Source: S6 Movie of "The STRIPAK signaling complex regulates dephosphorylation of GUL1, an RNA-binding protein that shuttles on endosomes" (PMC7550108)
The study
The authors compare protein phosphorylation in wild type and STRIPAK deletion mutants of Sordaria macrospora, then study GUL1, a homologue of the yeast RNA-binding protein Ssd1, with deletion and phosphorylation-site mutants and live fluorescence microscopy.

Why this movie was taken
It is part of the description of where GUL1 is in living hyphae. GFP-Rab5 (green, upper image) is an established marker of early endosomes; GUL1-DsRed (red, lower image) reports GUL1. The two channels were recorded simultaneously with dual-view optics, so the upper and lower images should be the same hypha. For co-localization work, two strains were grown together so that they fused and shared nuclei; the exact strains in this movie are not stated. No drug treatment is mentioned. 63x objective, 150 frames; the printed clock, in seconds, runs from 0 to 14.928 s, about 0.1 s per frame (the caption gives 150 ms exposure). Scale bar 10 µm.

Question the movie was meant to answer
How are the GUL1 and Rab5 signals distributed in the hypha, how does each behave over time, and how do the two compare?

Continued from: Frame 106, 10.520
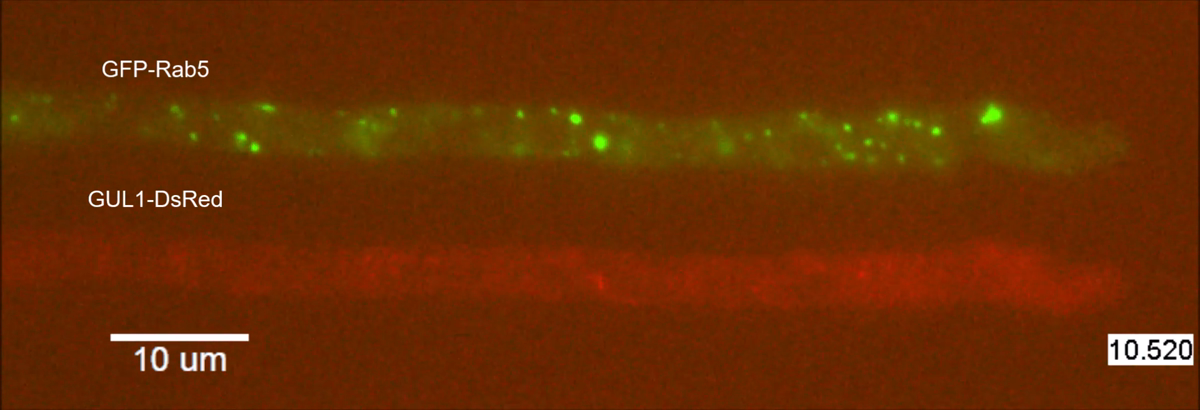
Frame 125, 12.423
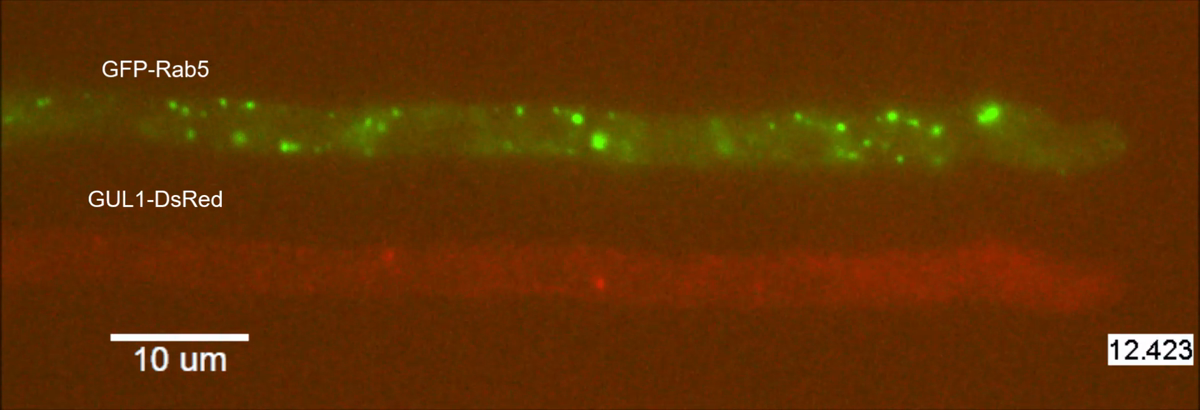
A bright endosome now runs tipward. Far behind the tip, one of the two bright Rab5 endosomes left by the earlier passing event stays at rest for about 0.3-0.5 s, then moves about 2 µm toward the tip at roughly 1.4 µm/s, while the other stays behind. This is slower than the fainter tipward runs seen before, but the organelle is much brighter and easier to follow. A plus-end motor would fit, kinesin-3 being the likely candidate from other fungi. Mid-hypha, a faint Rab5 endosome retreats about 3 µm at 2.6 µm/s. Along the opposite edge, a stretched Rab5 patch resolves into two endosomes nearly 2 µm apart, probably an overlapping pair separating. The large mid-hypha endosome and tip pair stay parked.

GUL1 moves as well. In the front half, a GUL1 particle runs nearly 4 µm rearward at about 2.8 µm/s, passing a row of parked endosomes; Rab5 along its path is slightly raised. Further back, the GUL1 particle that had been running tipward slows and parks, where it becomes distinct, with a bright Rab5 endosome about 0.4 µm away. Arrival by transport, rather than assembly on the spot, is thus the likelier origin. GUL1 at the large endosome is compact and stronger.

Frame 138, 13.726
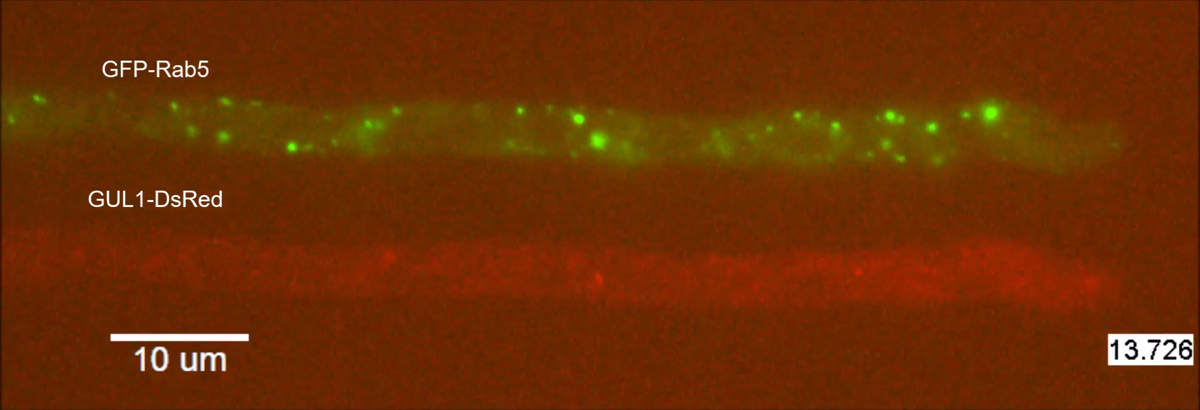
Endosomes behind the tip now move in both directions within a few micrometres of each other. The smaller member of the bright tip pair breaks away, moving rearward about 1.2 µm at roughly 1.4 µm/s after 13.0 s while its larger partner stays parked. The earlier drawing-together was therefore contact or overlap, not complete fusion. Nearby, along the opposite cell edge, two dimmer Rab5 endosomes move tipward. One covers about 1.3 µm before stalling beside a faint endosome; the other seems to travel about 3 µm, though overlap makes its track less certain. Oppositely directed motors probably act on neighbouring organelles here.

GUL1 follows none of these movers visibly. The GUL1 particle running rearward in the front half covers almost 2 µm more and is lost around 13.0 s. A parked GUL1 punctum nearby, weakly present since about 6.5 s, becomes much stronger from about 13.0 s without moving, by recruiting GUL1 or coming into focus. By the end it lies about 1.5 µm from the nearest distinct Rab5 endosome, so this particle appears separate from Rab5-rich endosomes. GUL1 at the large parked endosome persists, somewhat weaker.

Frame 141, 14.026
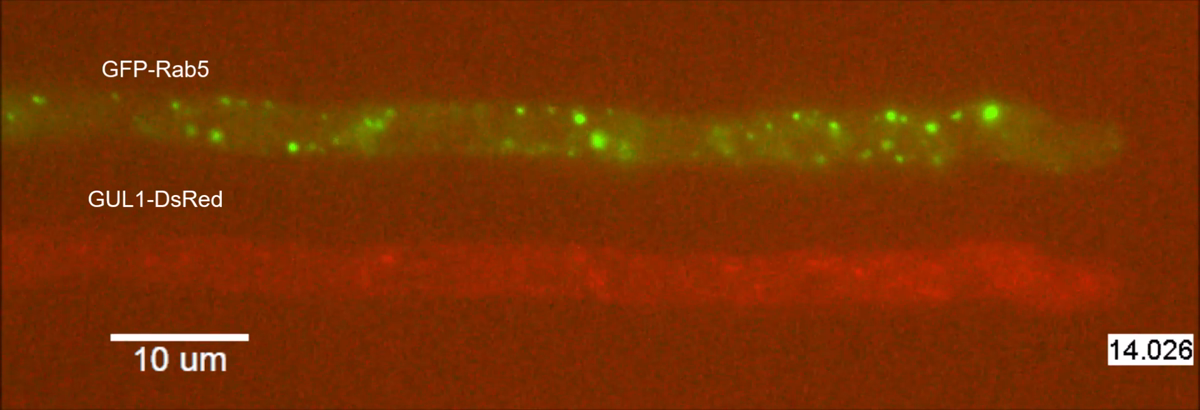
Rearward endosome transport speeds up just behind the tip. The smaller Rab5 endosome that broke away from the bright pair moves another 0.7 µm or so away from the tip in 0.3 s, advancing in every exposure at just over 2 µm/s, up from about 1.4 µm/s. Its larger partner stays parked, so the gap widens. As with the first tip runner, a slow start followed by fast motion suggests that motors, probably dynein, engage progressively or a tether gives way. Far behind the tip, a bright endosome moves about 0.5 µm rearward while a faint one nearby runs tipward, and a dim endosome tipward of the large mid-hypha one also starts rearward.

No distinct GUL1 punctum accompanies these movers. At the large parked endosome, GUL1 weakens by about half and stretches toward the bright neighbouring endosome, while Rab5 keeps its shape. Part of the GUL1 may be leaving in that direction, as another particle did earlier, although loss of focus could also weaken it. The GUL1 punctum parked further back stays fixed as endosomes move around it. The isolated front-half GUL1 punctum stays in place.

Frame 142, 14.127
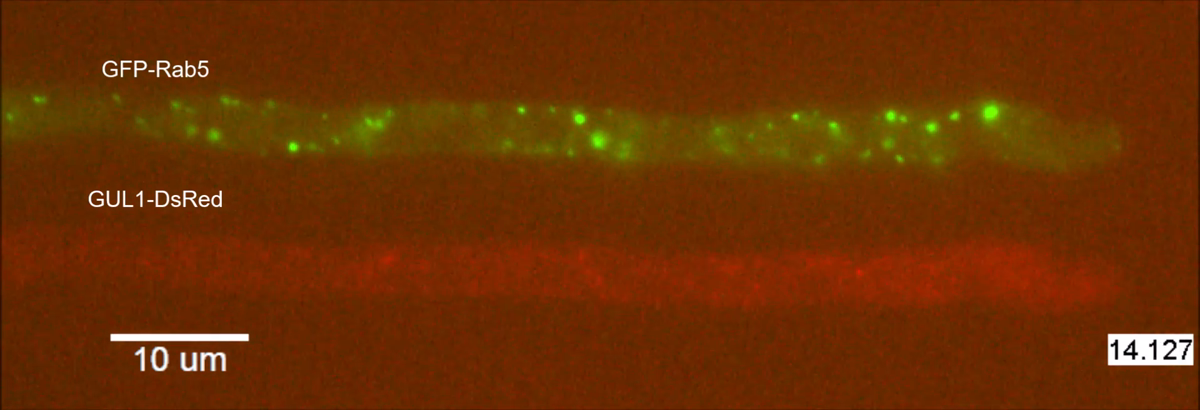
Little changes over this single 0.1 s exposure, but early-endosome transport just behind the tip appears to continue. The smaller Rab5 endosome that left the bright pair shifts perhaps another 0.2 µm rearward, while its large partner stays parked. That step agrees with the preceding run, probably on dynein, but is too short to show any change in speed. Far behind the tip, faint Rab5 endosomes shift or change brightness only slightly, so no new run can be called.

A small GUL1 punctum stands out in the front half, nearly 2 µm from the nearest bright Rab5 endosome. It is probably the isolated punctum that had weakened, so that weakening need not have been disassembly; focus or noise could explain it. GUL1 at the large parked endosome remains diffuse, and the punctum near the rear cluster stays in place but weaker. The background darkens too, so general GUL1 dimming does not show protein loss. No distinct GUL1 spot accompanies the runner.

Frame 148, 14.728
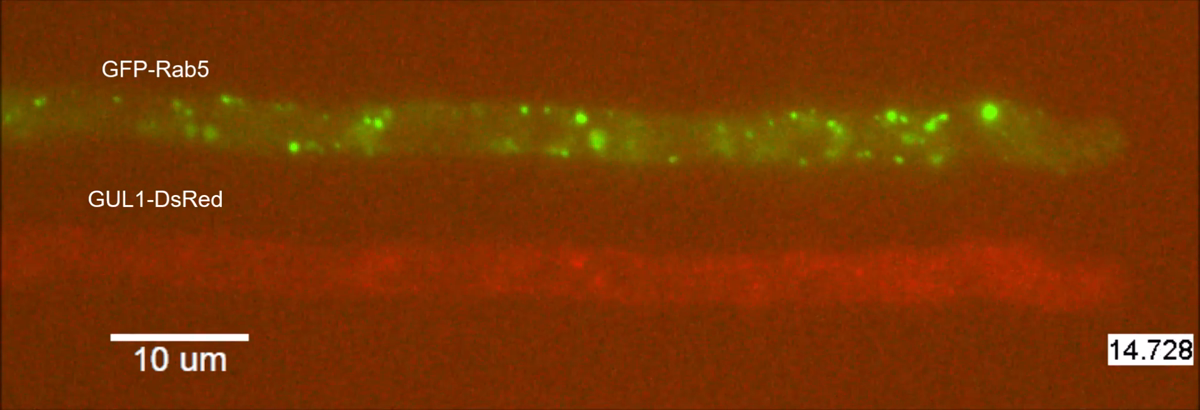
The smaller Rab5 endosome from the tip pair keeps retreating but slows, covering about 0.8 µm in 0.6 s (roughly 1.3-1.5 µm/s). It closes on a parked endosome until the two are joined or overlapping. The motors, probably dynein, may be meeting an obstacle or disengaging; earlier meetings ended in passing, so fusion cannot be assumed. Its former partner stays parked. Mid-hypha, tipward of the large endosome, a dim Rab5 endosome runs about 2 µm rearward at roughly 2.7 µm/s.

GUL1 gathers at the bright neighbour of the large mid-hypha endosome, more strongly towards the end, while the large endosome keeps a weaker punctum. GUL1 spots appear between the two organelles first, so material probably passed the 1.5 µm or so from one to the other, although a separate particle arriving at the neighbour would look similar. The large endosome's Rab5 spot meanwhile becomes weaker and less compact, and the very bright endosome near the tip has no matching GUL1 punctum. GUL1 therefore does not simply scale with Rab5, as bleed-through would predict. Neither endosome moves. The isolated front-half GUL1 punctum weakens in place, perhaps by leaving focus, and no distinct GUL1 spot follows the tip-pair runner.

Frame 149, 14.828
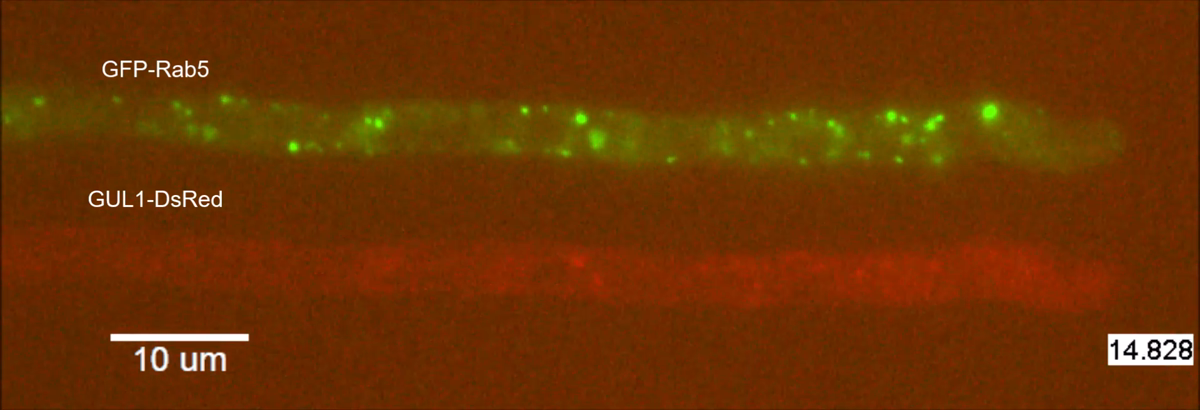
Endosome transport shows no new phase over this single 0.1 s exposure. The smaller Rab5 endosome from the tip pair stays joined to or overlapping the parked endosome it reached, shifting by perhaps 0.2 µm at most. That fits its earlier slowing, but cannot separate a stop from continued slow movement, or contact from fusion. Its large former partner and the endosomes far behind the tip hold position.

A GUL1 punctum persists at the bright neighbour of the large mid-hypha endosome, while GUL1 at the large endosome itself is weaker and hard to tell from the cytoplasmic pool. Both organelles keep their Rab5 and stay parked, so GUL1's association with them remains possible but untested by shared movement. No distinct GUL1 spot matches the very bright endosome near the tip. GUL1 looks dimmer in the rear of the hypha, but the background darkens too, so this does not show protein loss.

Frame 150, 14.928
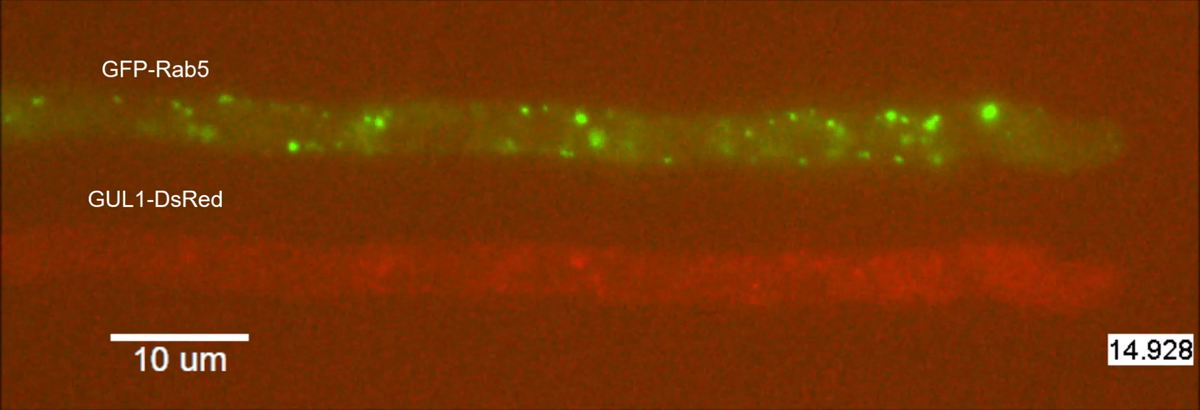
Early endosomes stay mostly parked over this last 0.1 s exposure. The smaller Rab5 endosome from the tip pair remains against the one it reached and the two look more compact, but contact, overlap and fusion still cannot be told apart. A faint endosome at the cell edge, tipward of the large mid-hypha endosome, shifts perhaps 0.3 µm rearward, the latest step of a run of about 3 µm.

The GUL1 punctum at the large endosome's bright neighbour persists and is clearer. Weak GUL1 grains elsewhere also stand out more, but the background brightens too, so this does not show new particle assembly.

Overall, Rab5 marks many discrete endosomes that alternate between rest and directed runs both ways, probably driven by motors. GUL1 is mainly cytoplasmic, but many weak GUL1 particles also run both ways at 2-3 µm/s, some apparently reversing, while others park. The brightest moving endosomes carry no distinct GUL1 punctum; the GUL1 runners lie, on average, on paths with a weak excess of Rab5, so many may ride Rab5-poor or out-of-focus endosomes. At least one parked GUL1 punctum has no detectable Rab5. Partial co-transport is therefore supported, but not for every particle.

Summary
Early endosomes carry Rab5 and sort material taken up at the plasma membrane. In this hypha they alternate between parking and directed transport in both directions. The most conspicuous runs went away from the tip: from just behind it (about 1-5 s, up to 2.5-3 µm/s), far behind it (8-10.1 s) and from the tip pair (13-14.7 s). Tipward runs, mostly by fainter endosomes, were at least as numerous, at 2-3 µm/s (for example 1.9-3.4 and 4-6.3 s); a bright endosome followed at 11-12.4 s. Neighbours stayed parked meanwhile, so individual organelles were moved rather than the cytoplasm. Dynein and kinesin-3 do this in other fungi (PMC4148197), but neither motors nor microtubules were imaged.

GUL1, a presumed mRNA-binding protein, stayed mainly cytoplasmic, but many weak GUL1 particles, probably ribonucleoproteins, ran 3-10 µm at 2-3 µm/s, both ways. Two seemed to reverse (about 3.6 and 7.7 s). Others parked, notably at the large mid-hypha endosome, from which part of the GUL1 ran off at about 4.6 s and perhaps again near 14 s.

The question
Distribution is clear: Rab5 marks dozens of discrete endosomes, while GUL1 fills the cytoplasm with weak puncta (00.000). Both have parked and running populations with similar speeds and directions. In a companion movie of GUL1-GFP with the microtubule inhibitor benomyl, puncta only stay in place, whereas an untreated hypha shows runs both ways, which supports microtubule-based transport.

Colocalization is partial. GUL1 matches the large parked endosome (4.107, 8.916, 13.726) and later its neighbour (14.928), whereas other equally bright endosomes carry almost none, so bleed-through is not the cause. A parked front-half punctum has no detectable Rab5 (about 2-6 s).

Comigration is supported, weakly for single particles. Along 19 traced GUL1 paths, Rab5 averages about four times that on displaced paths, and about two thirds of the paths exceed most displaced ones. The excess is faint, a small fraction of a bright endosome, and is visible by eye for the traveller at 4.1-4.8 s. Conversely, bright Rab5 runners have no distinct GUL1 punctum.

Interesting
First, GUL1 comes and goes at a parked, Rab5-bright endosome, and once part of it departs by a directed run. It may dock briefly, perhaps to deliver or collect mRNA. My confidence is moderate for the departure, low for its purpose. Fast volumetric imaging with tagged target mRNA would test it.

Second, GUL1 runners go with faint Rab5 rather than with the brightest endosomes. They may ride small or Rab5-poor early endosomes, or organelles out of focus. My confidence is moderate for the average, low for any one particle. Brighter tags, other endosome markers and endosome-motor mutants would help.

Third, the apical 8-10 µm held few bright endosomes once the first runner had left, while a large one stayed parked just behind, and the tip did not measurably advance in 15 s. This could be a local organization of transport, or a paused or slow hypha. Comparing growing and arrested hyphae, with microtubules and endocytic sites labelled, would distinguish these.

